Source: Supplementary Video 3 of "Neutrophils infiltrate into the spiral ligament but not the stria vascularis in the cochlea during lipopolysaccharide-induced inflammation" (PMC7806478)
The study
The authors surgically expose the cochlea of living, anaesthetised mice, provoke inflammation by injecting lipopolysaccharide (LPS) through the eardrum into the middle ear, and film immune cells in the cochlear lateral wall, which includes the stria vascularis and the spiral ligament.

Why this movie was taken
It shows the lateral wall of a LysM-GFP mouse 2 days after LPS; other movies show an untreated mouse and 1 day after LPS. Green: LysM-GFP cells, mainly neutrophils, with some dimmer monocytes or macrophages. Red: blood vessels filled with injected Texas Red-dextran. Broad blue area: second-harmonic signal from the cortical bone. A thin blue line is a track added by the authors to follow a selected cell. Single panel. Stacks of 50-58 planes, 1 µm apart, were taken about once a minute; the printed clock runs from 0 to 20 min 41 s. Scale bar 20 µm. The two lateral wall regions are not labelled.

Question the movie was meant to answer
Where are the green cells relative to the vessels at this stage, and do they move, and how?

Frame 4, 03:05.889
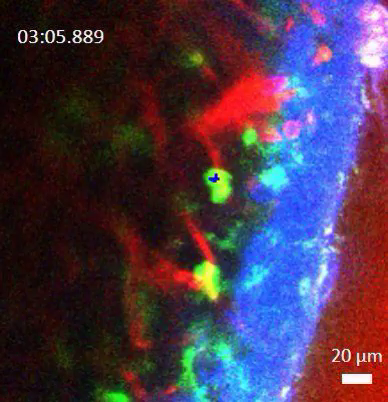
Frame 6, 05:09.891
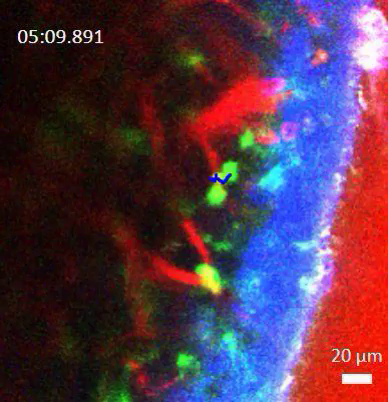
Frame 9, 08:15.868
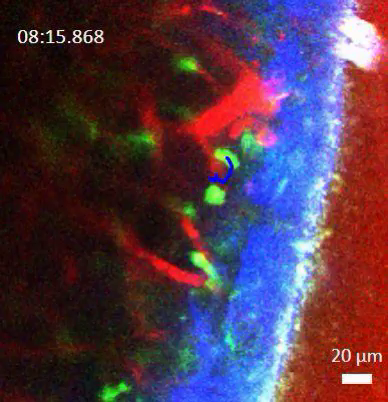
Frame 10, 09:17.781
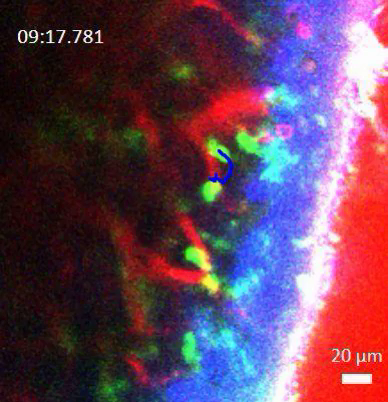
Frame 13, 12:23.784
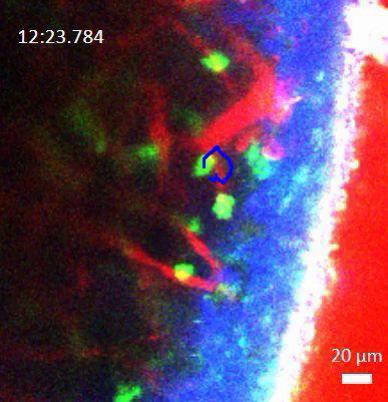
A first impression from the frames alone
Possible canal crossing the bony shell, linking the lateral wall to the outer bone surface. Seen: from frame 4 a short bright spike projects inward from the outer bone edge and stays at nearly the same place for the rest of the movie. From about frames 12-14 a dim patch that lacks second-harmonic signal appears on the soft-tissue side of the bone at the same level. In frames 17-21 it deepens into a band, roughly 10-15 µm wide and 30-40 µm long by eye, that lines up with the spike. It holds only dim GFP- and dextran-channel signal. Known: missing second harmonic means no ordered collagen, and canals through cortical bone carry vessels and myeloid cells in long bones and skull. Inference: two features at opposite ends of one line, revealed as depth drifts, fit a canal better than uneven bone signal. After middle-ear LPS it could carry fluid, mediators or cells into the cochlea. No cell is seen passing through. The notes mention only weakening bone signal.

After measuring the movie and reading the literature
Possible soft canal through the bony cochlear wall
A narrow gap in the bone signal of the mouse cochlear wall lines up with a bright spike at the outer bone surface and could be a small canal, but the movie follows the gap only part of the way through, and similar bone channels are already known around the ear.

The cochlea is enclosed in bone, and the paper states that LPS in the middle ear reaches it through the round window. A canal through the side of the shell would be another route. The test that would decide, reslicing the z-stack, cannot be run on this file, and the one continuity test available came out against a through passage.

The observation holds. A small bright spike points inward from the outer bone edge and recurs at nearly the same position from frame 4 on. In frames 17-21 (5 of 5) a band without second-harmonic signal cuts into the bone from the soft-tissue side. Blue is 65-147 inside it against 174-242 beside it, over a width of 14-20 µm. The band points toward the spike.

Several measurements limit it. Bone signal returns before the spike is reached, and 27 µm from the outer edge no gap is found in any of 8 frames tested. The rim is saturated, so a narrow continuation could be hidden. A notch is already present in frames 1-12, about 15 µm higher, and becomes an enclosed patch in frames 14-16; these may not be one structure. Other gaps open at the inner edge in frames 9, 18, 20 and 21. The gap holds no dextran excess, and a cell inside it is seen in 0 of 21 frames. Green and red do not fall in it, which excludes a shadow dimming all channels, but blood lying above absorbs blue strongly and is not excluded.

The best support comes from elsewhere in the paper. A gap in line with an outer spike appears in 2 of 3 movies: in Video S2 a vessel runs toward it (also Fig 2B). One still, Fig 1E, shows a dark band crossing essentially the full bone to a spike in the middle ear space. None is marked or discussed in the text read. Video S1, untreated, shows pits but no clear crossing. All examples have an outer tag that might itself cast a shadow.

I judge a real bone gap about 65% likely and a canal going right through about 40%. Tube shape, contents and any role in inflammation are untested.

Such channels are a known kind. In rats, channels about 19 µm wide link capsule marrow to a middle ear muscle fossa, and others reach the spiral ligament (PMC11137668). In mice, vessels cross bulla bone to the middle ear lining (PMC9555619). Only a direct passage in the mouse cochlear capsule would be new, and it is not demonstrated here.

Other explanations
1. Blind pocket of spiral ligament or a marrow space, with the outer spike an unrelated tag of mucosa or periosteum: about 25%. For: blue recovers before the spike; other indentations at the inner edge; rounded pits in Video S1. Against: collinearity here, in S2 and in Fig 1E.
2. Shadow from something lying above, e.g. blood or the outer tag: about 20%. For: there is an outer tag in all three examples; SHG at 880/2 = 440 nm is strongly absorbed by haemoglobin (established knowledge), so blood could dim blue selectively. Against: green and red are not reduced in the gap, which excludes a shadow dimming all channels but not a blood-selective one.
3. Uneven SHG from collagen orientation, depth loss or display rescaling: about 15%. For: display levels and depth change through the movie, blue weakens overall by frame 21, and several gaps open together. Against: local contrast rises to 105-122 grey levels while neighbours at matched depth stay higher.
A surface groove or surgical nick could mimic any of these and is not testable. The through canal keeps the remaining 40%.

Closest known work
Nearest: PMC11137668 (opened, passages read): rat temporal bone. Channels from otic capsule marrow reach the spiral ligament, and others (mean diameter 19.0 ± 19.9 µm) reach the tensor tympani fossa of the middle ear; some contain vessels, and channels are lined by macrophages. Same: size, bone, and a cochlea-middle ear link via marrow. Differs: rat, fixed cleared tissue, via marrow; it states that bone and cochlear vascular systems always appeared separated.
PMC9555619 (opened, passages read): mouse trans-cortical vessels join tympanic temporal bone marrow to middle ear mucosa. Differs: bulla wall, not cochlear capsule.
PMC5535263 (opened, passages read): multiphoton SHG of mouse cochlea through bone; no canal in the passages read.
PMC4390612 (not opened): two-photon imaging of guinea pig cochlear vessels in vivo.
Left as new: only a possible direct passage in living mouse cochlear capsule, which is not demonstrated here.

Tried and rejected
First scripts failed for a missing module and were rerun. A shadow dimming all channels was rejected because green and red stay level; a blood-selective one could not be. Sideways drift as the cause of the gap's shift was rejected because the spike does not make the same shift. A perfused vessel in the gap was rejected for this plane (red 52-60, as in flanks). A claim that the gap is unique was dropped: fixed-depth scans found others. Eight literature searches gave no report of a direct passage in mouse.

